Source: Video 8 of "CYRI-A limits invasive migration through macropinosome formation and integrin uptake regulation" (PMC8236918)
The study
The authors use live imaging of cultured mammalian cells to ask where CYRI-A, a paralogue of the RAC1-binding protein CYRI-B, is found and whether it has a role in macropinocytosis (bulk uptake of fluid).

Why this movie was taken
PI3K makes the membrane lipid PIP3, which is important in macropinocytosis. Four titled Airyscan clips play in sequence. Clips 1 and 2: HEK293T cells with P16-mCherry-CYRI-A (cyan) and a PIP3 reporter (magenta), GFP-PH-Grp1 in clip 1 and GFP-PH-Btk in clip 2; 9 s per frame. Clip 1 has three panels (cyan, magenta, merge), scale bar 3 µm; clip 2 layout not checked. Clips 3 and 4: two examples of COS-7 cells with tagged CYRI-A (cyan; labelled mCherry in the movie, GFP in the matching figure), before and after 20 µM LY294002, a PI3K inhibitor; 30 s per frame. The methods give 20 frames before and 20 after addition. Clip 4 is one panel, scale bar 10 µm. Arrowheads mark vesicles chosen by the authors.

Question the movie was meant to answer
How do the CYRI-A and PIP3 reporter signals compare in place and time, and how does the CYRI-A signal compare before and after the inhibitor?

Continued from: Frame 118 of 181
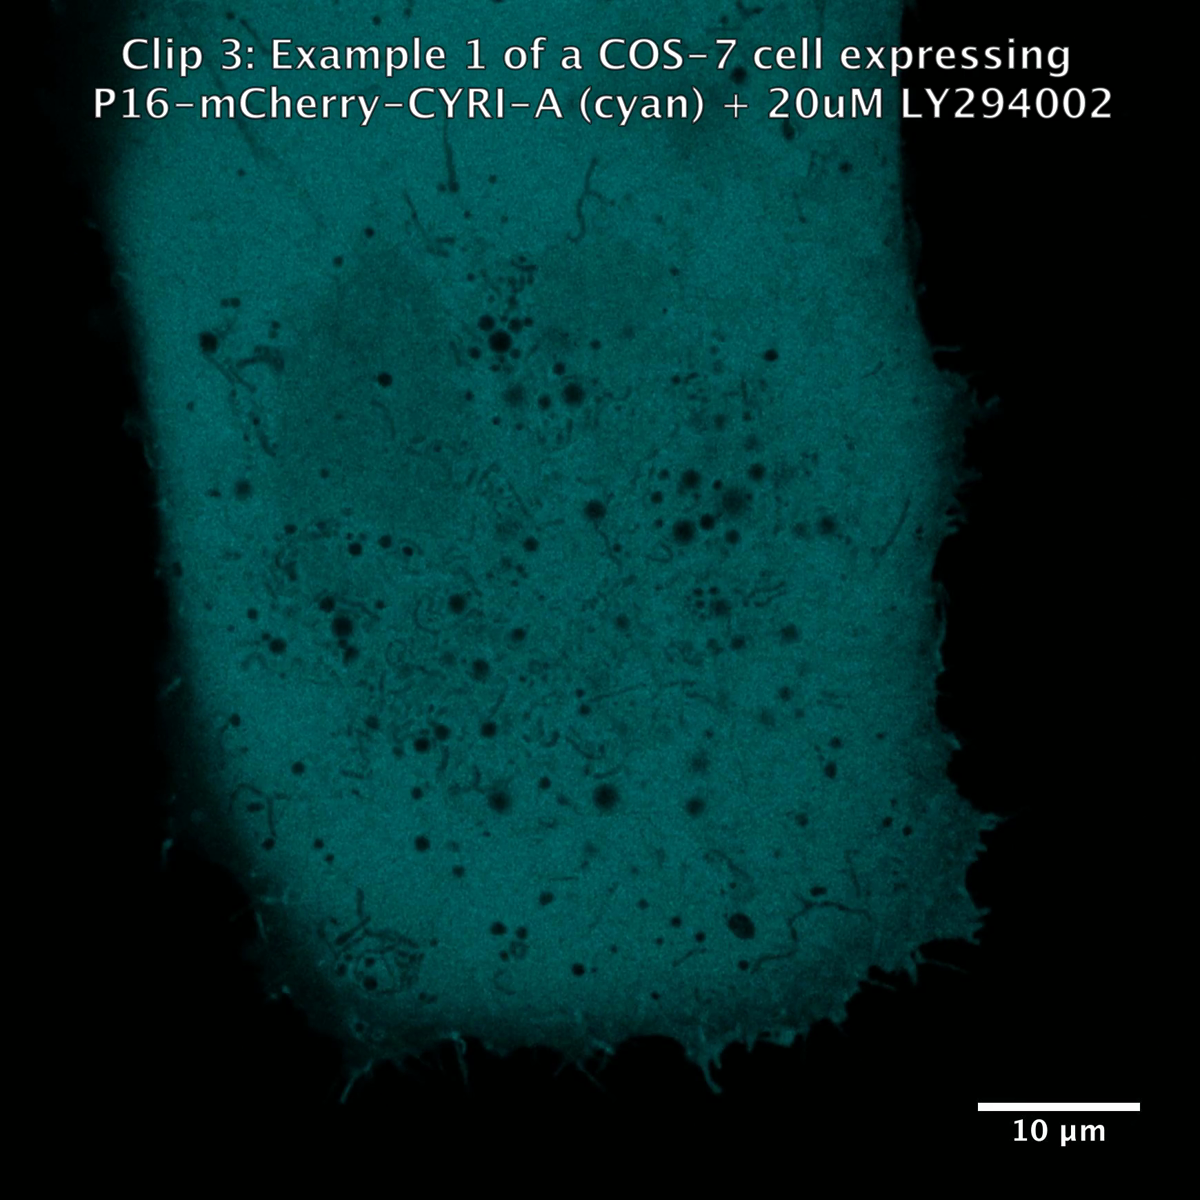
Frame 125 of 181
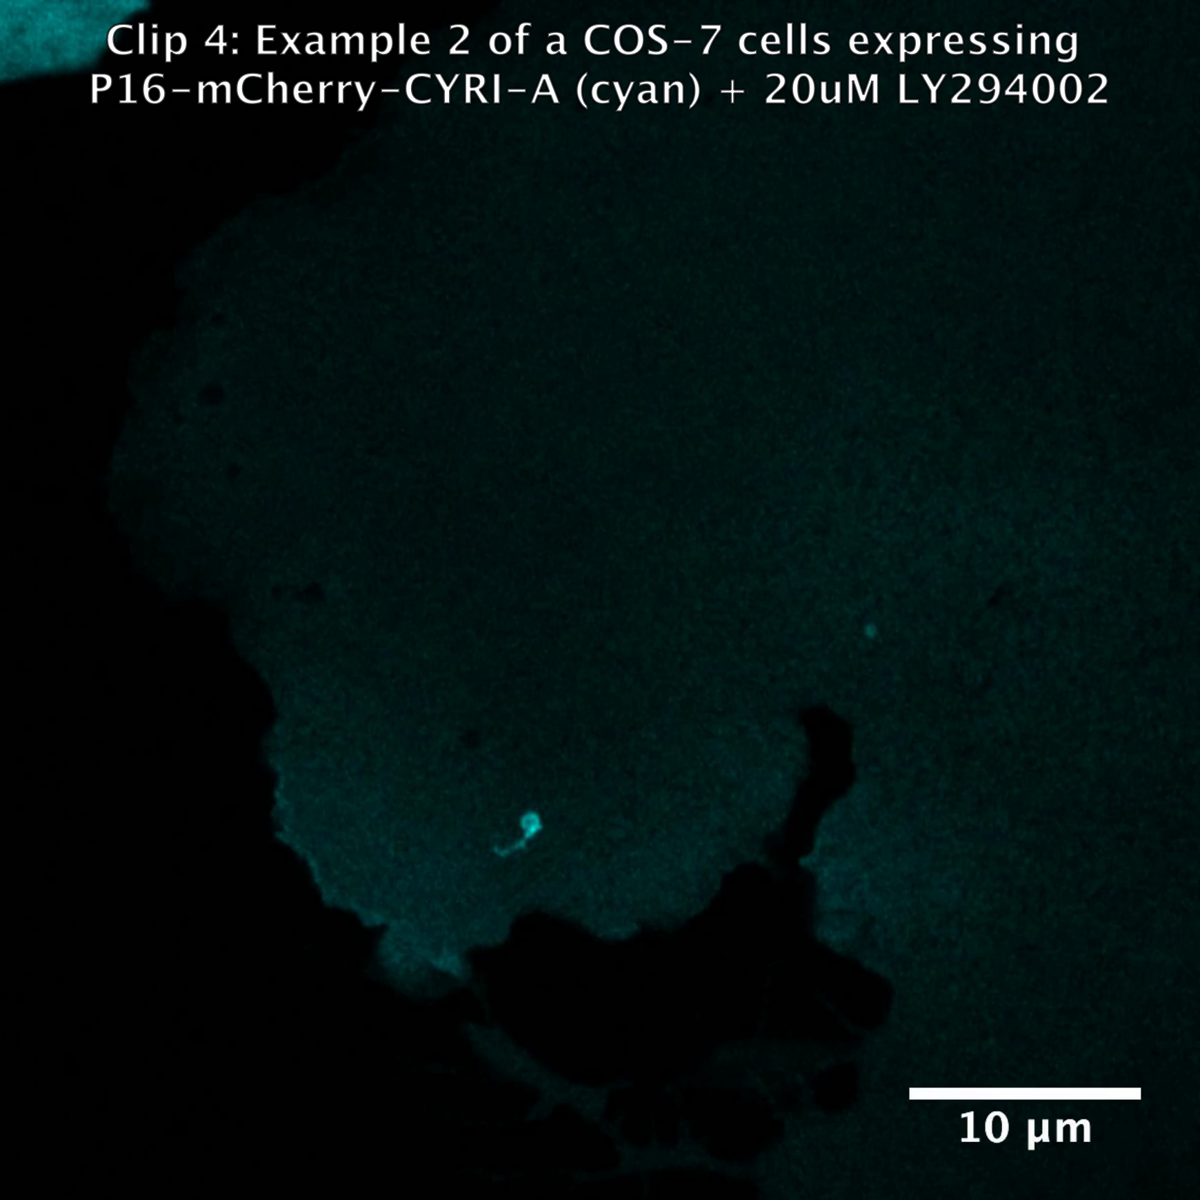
The first COS-7 cell ends without a distinct CYRI-A focus, and the movie now turns to a second COS-7 cell that has CYRI-A concentrated on a vesicle. The coated vesicle is about 1 µm across, lies roughly 4 µm inside the lamella's free edge, and carries a thin, bent CYRI-A tail nearly 2 µm long. The head looks like a small ring, so it is probably a young macropinosome. The tail may be a tubule, as sorting machinery draws from new macropinosomes in other cells to retrieve membrane, or a collapsed fold or neck left from formation. One frame can't tell which way membrane moves.

Only one other faint spot is visible, so CYRI-A again loads selectively. Diffuse CYRI-A is low here compared with the neighbouring cell at the corner, so this enrichment isn't simply a product of high expression. This is probably before LY294002 takes effect, but addition is unmarked and PIP3 isn't imaged.

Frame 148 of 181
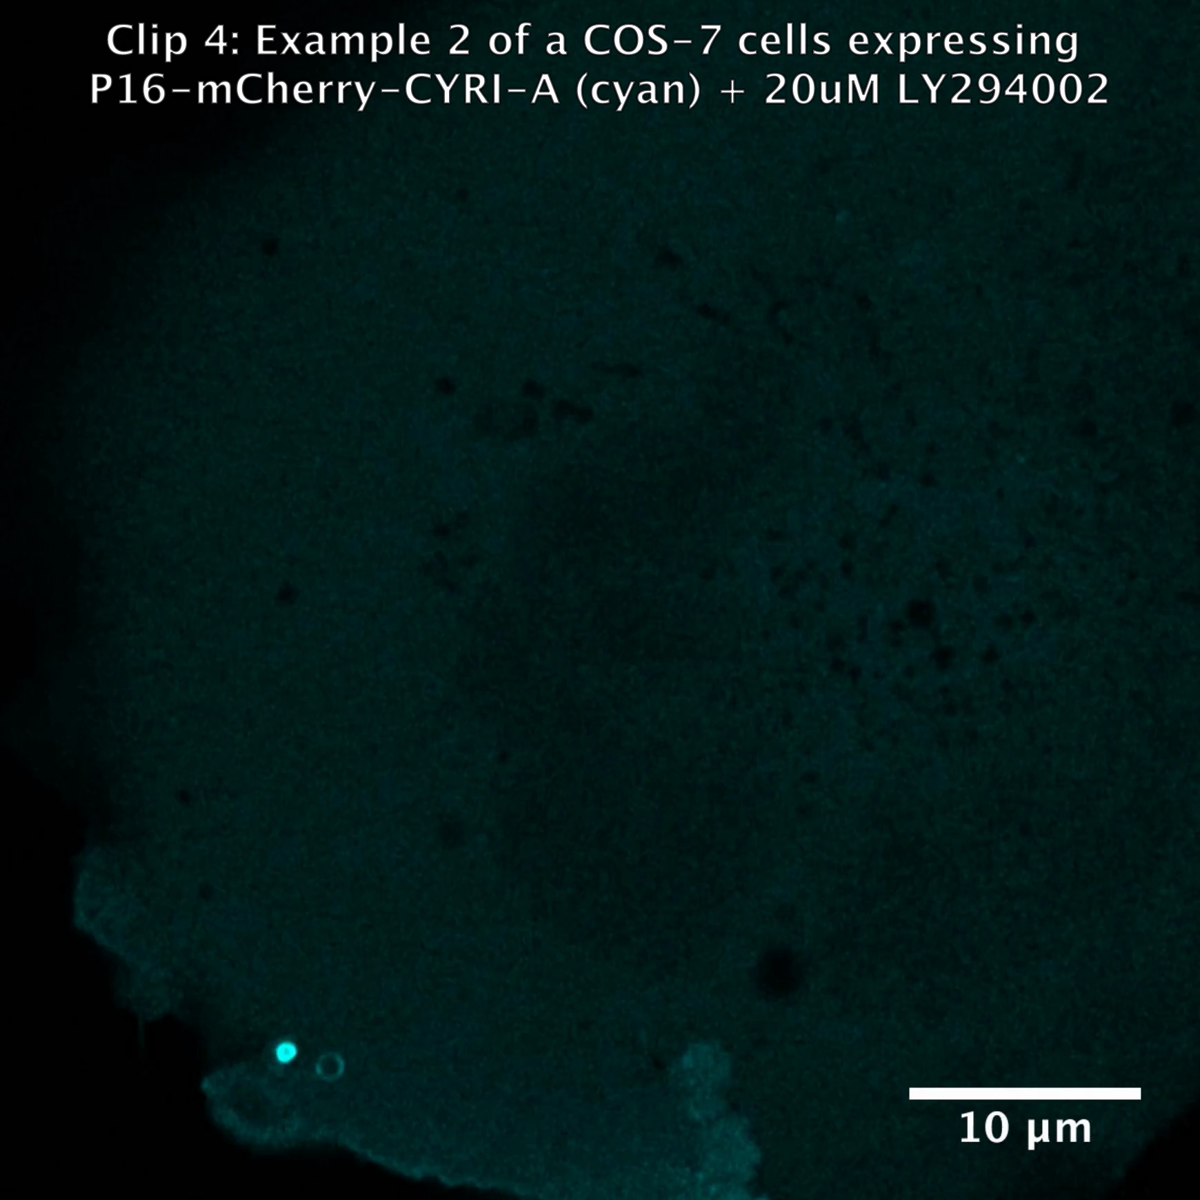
The second COS-7 cell is in a highly active macropinocytic phase. Over about 8 min its lower margin advances roughly 10 µm, folding into lobes and cups, and CYRI-A repeatedly concentrates just behind this front. Early on it forms a clean ring about 2.3 µm across inside the margin, a likely macropinosome, with only a smaller ring in the same area 30 s later. Later it lines a dark space about 4 µm wide at the edge, perhaps a cup not yet closed; within 90 s bright vesicle clusters occupy this zone, followed by a chain of small rings. The large space may have broken up or collapsed into these, but wide sampling can't trace them.

CYRI-A tubules recur, one about 5 µm long. One tail joins a bright focus to a rounded peripheral fold, making a collapsed neck plausible there; others could be membrane drawn from vesicles for retrieval.

Now only a bright 0.9 µm vesicle and a faint 1.2 µm ring remain, probably at different stages of loading or release. This is still within the 20 frames stated to precede LY294002, so such abundant recruitment is the untreated behaviour.

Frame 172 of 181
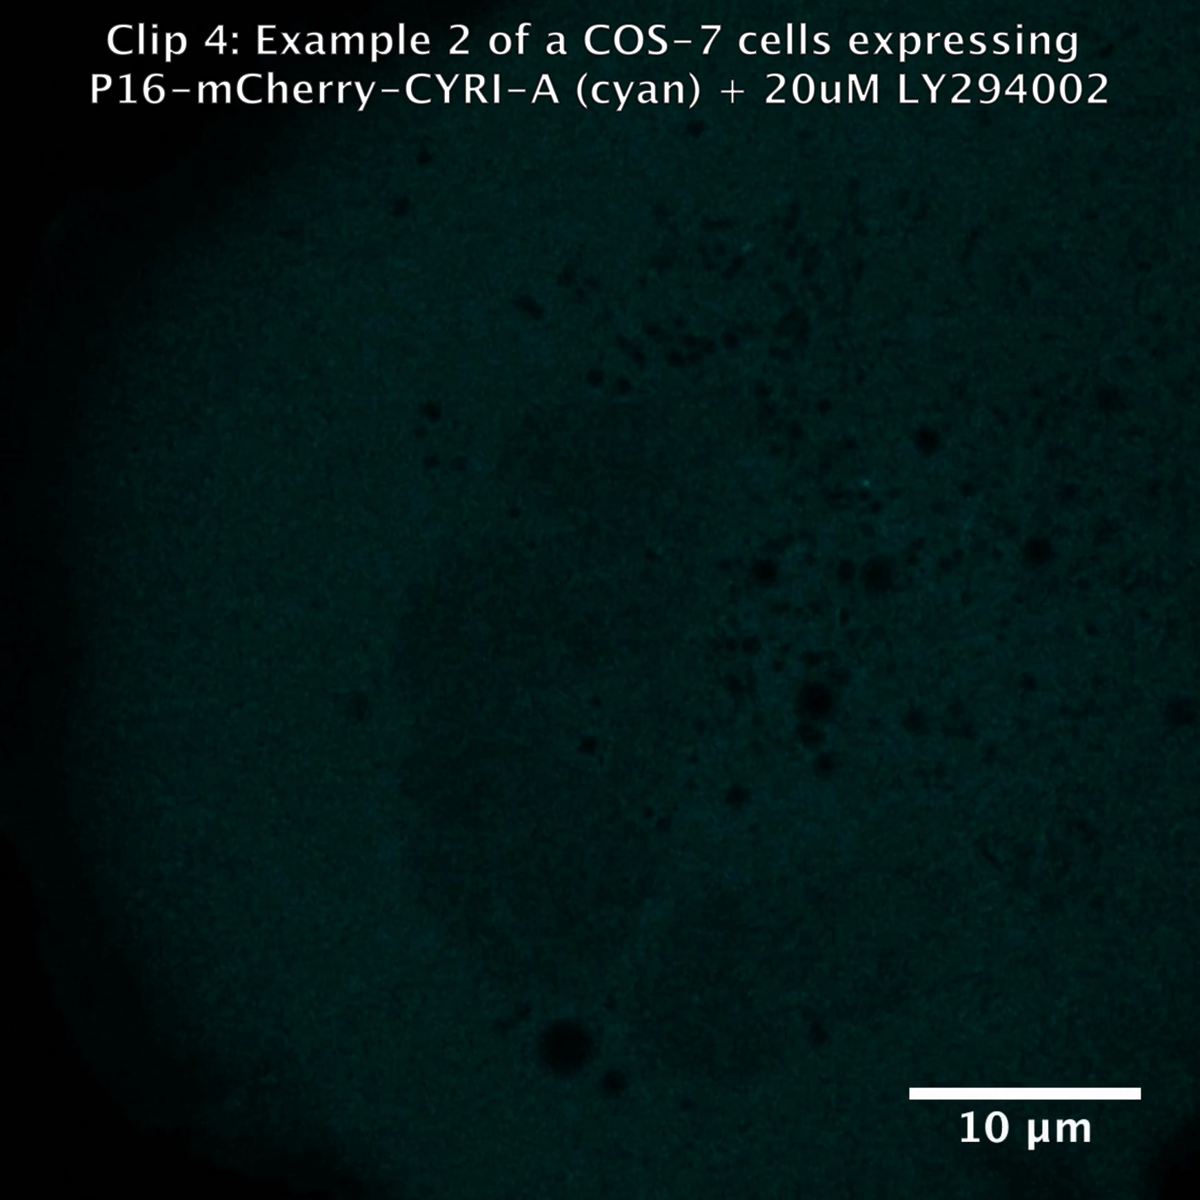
The second COS-7 cell leaves its macropinocytic phase and makes no new CYRI-A rings at its visible margin for about 6.5 min after LY294002, whose addition is now marked on screen. The decline begins just before: the faint ring is lost within 30 s and the bright vesicle within a minute, probably by normal turnover, while CYRI-A strands and lobed ruffles persist, the last lobe being present 30 s before the label. The inhibitor evidence is therefore the failure to replace these structures.

That evidence is weakened because most of the advancing lower margin has passed out of the field, and the field shifts about 2 µm further at addition, leaving only its side toward the free edge in view. There the lobed border becomes smooth and, after a few minutes, extends as a thin, dim lamella with an occasional fold. Flat protrusion therefore continues, so the loss may be of cups and their closure rather than of all protrusion. Fewer macropinosomes and failed coating can't be separated.

Cytoplasmic CYRI-A persists across the cell body, so loss of the protein isn't the reason. More round compartments come into view beside the nucleus, but they remain rimless and the largest is still about 2 µm.

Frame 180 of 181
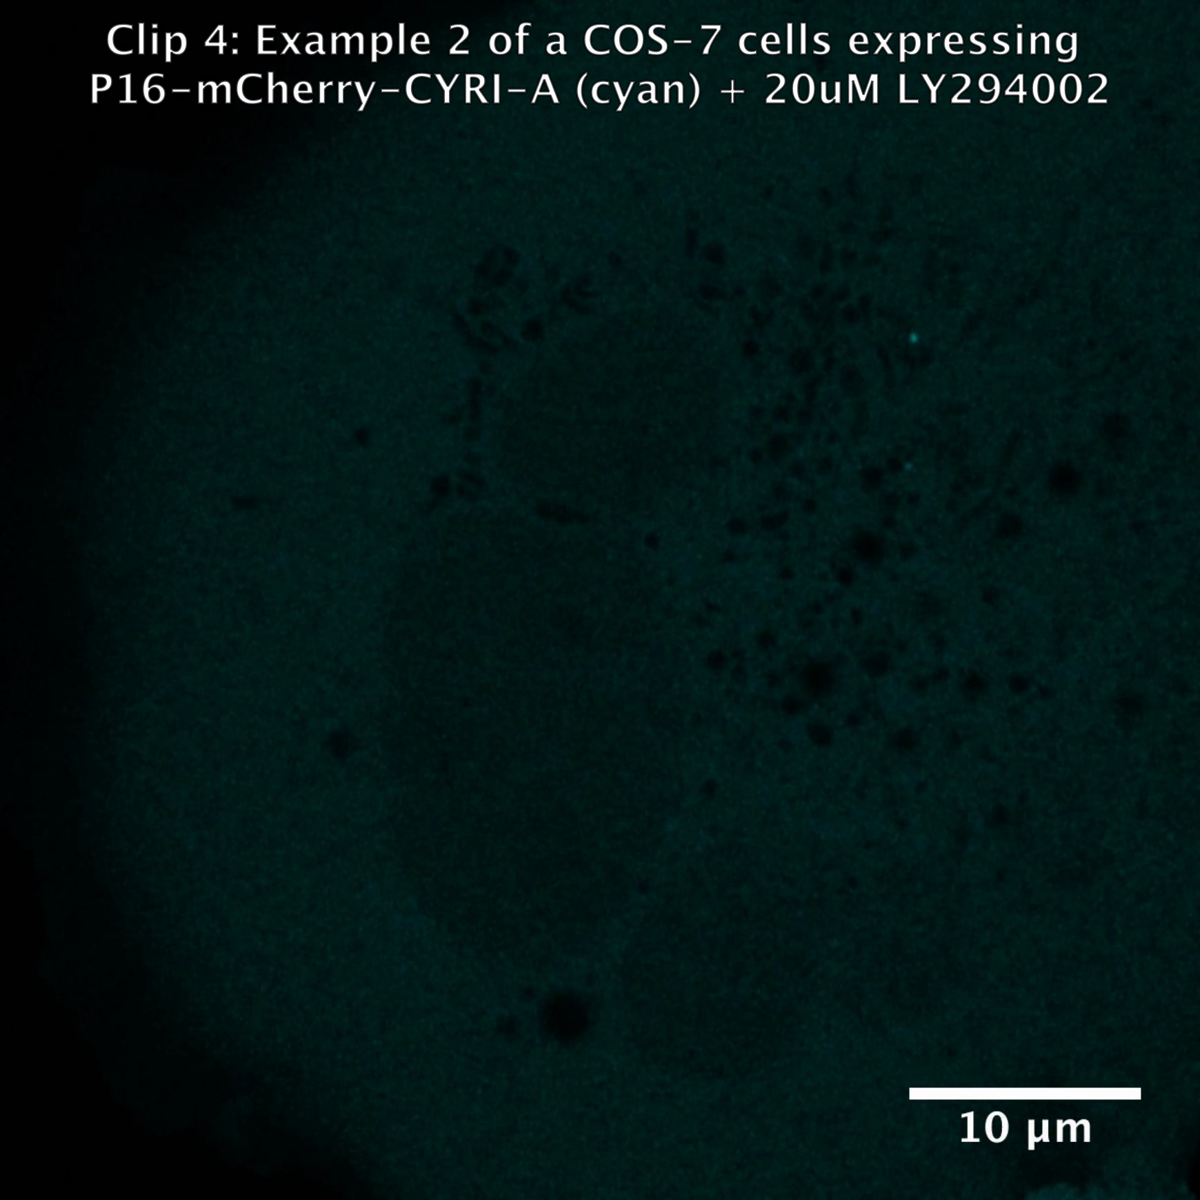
The second COS-7 cell stays in its quiet state under LY294002: no CYRI-A ring, tubule or cup appears in view over another 3 min, bringing the gap to about 9.5 min since the label. Most of the margin that had been ruffling lies outside the field, so events there could be missed. Cytoplasmic CYRI-A holds nearly steady and the visible edge remains a smooth, thin lamella, while mitochondria and round compartments keep rearranging, so the cell isn't simply arrested. Two sharp CYRI-A specks, about 0.3 µm across, persist among the organelles beside the nucleus. They lie far from the margin and show no lumen, so they may be small endosomes or aggregates rather than new macropinosomes. The round compartments stay rimless and grow no larger.

Both COS-7 cells therefore lose CYRI-A-coated vesicles. In the first HEK293T cell the coat formed after PIP3 had gone, and in the second it outlasted PIP3, so PI3K probably acts upstream, by building or sealing the cup or activating RAC1, rather than PIP3 alone holding CYRI-A. Without a fluid marker, failed uptake and failed coating remain inseparable.

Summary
Cells take up fluid by folding RAC1-driven, PIP3-rich ruffles into cups that seal into macropinosomes; CYRI-A binds active RAC1 and opposes its signal to Scar/WAVE. In the first HEK293T cell, a PIP3-lined pocket formed by 18 s and looked separate from the plasma membrane by 54 s. PIP3 was barely detectable on it by 72 s. At about 90 s CYRI-A ringed what is probably the same vesicle, brightened, and was gone by about 153 s, leaving a bare lumen. In the second cell PIP3 again came first, but CYRI-A arrived while PIP3 was still present; PIP3 held for about 36 s, then faded over the next minute, and the coat lasted about two minutes. A neighbouring vesicle kept strong PIP3 for at least 198 s without a CYRI-A ring.

Both COS-7 cells formed CYRI-A foci near ruffles, and the second also formed rings and tubules, over the 10 min before LY294002. After the on-screen label no new coated vesicles were seen for about 9.5 min, although CYRI-A remained in the cytoplasm. Broad ruffling also declined; the first cell kept spikes and the second a thin lamella.

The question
The movie answers the first part fairly clearly: PIP3 comes first, on cup and new vesicle, and CYRI-A follows, either after PIP3 has gone or overlapping with it for about a minute and outlasting it (frames 3–18 and 27–50). PIP3 loss is therefore not required before CYRI-A can load. This rests on one clear vesicle per cell, and the first changed shape when coated, so its identity is probable rather than proven.

The second part is answered partly. In the first COS-7 cell bright foci recur up to the frames just before the label and are nearly gone a minute later, for the rest of the clip (frames 63–118); this is the stronger case. In the second cell the last coated vesicles faded up to a minute and a half before the label, and most of the ruffling margin then lay outside the field, so its later absence counts for less (frames 125–180). Both fields shifted at addition. The movie has no vehicle control. An untreated COS-7 cell in the study's first movie shows CYRI-A structures in every frame of its clip, so a long quiet spell is not simply usual. In macrophages LY294002 blocks macropinosome sealing while ruffling recovers [PMC8355319], so failed closure, failed uptake and failed coating all remain possible without a fluid marker.

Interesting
1. One vesicle kept PIP3 brighter than the plasma membrane while moving about 2 µm inward, without a CYRI-A ring, whereas its neighbour loaded CYRI-A with PIP3 still present (frames 34–57). PIP3 level alone therefore doesn't decide CYRI-A loading; the uncoated vesicle may lack active RAC1. The observation is firm, the explanation speculative. Test: image a RAC1-activity reporter and CYRI-A while forcing PIP3 loss with a recruitable phosphatase.

2. CYRI-A labels tails and tubules up to about 5 µm long in the second COS-7 cell (frames 125–148), and a streak beside the PIP3-rich HEK293T vesicle brightened, broke up and faded (frames 50–57). They could retrieve membrane, perhaps carrying receptors, or be collapsed necks. Their presence is clear, their direction unknown. Test: faster volumetric imaging with a fluid dye, sorting nexins and integrin cargo.

3. The first macropinosome became larger and peanut-shaped as CYRI-A arrived, then rounded as the coat left (frames 9–18). Fusion may accompany coating, or residual actin may deform the vesicle; I have low confidence in either. Test: volumetric imaging with two sequential fluid dyes and an actin marker, with and without CYRI-A.

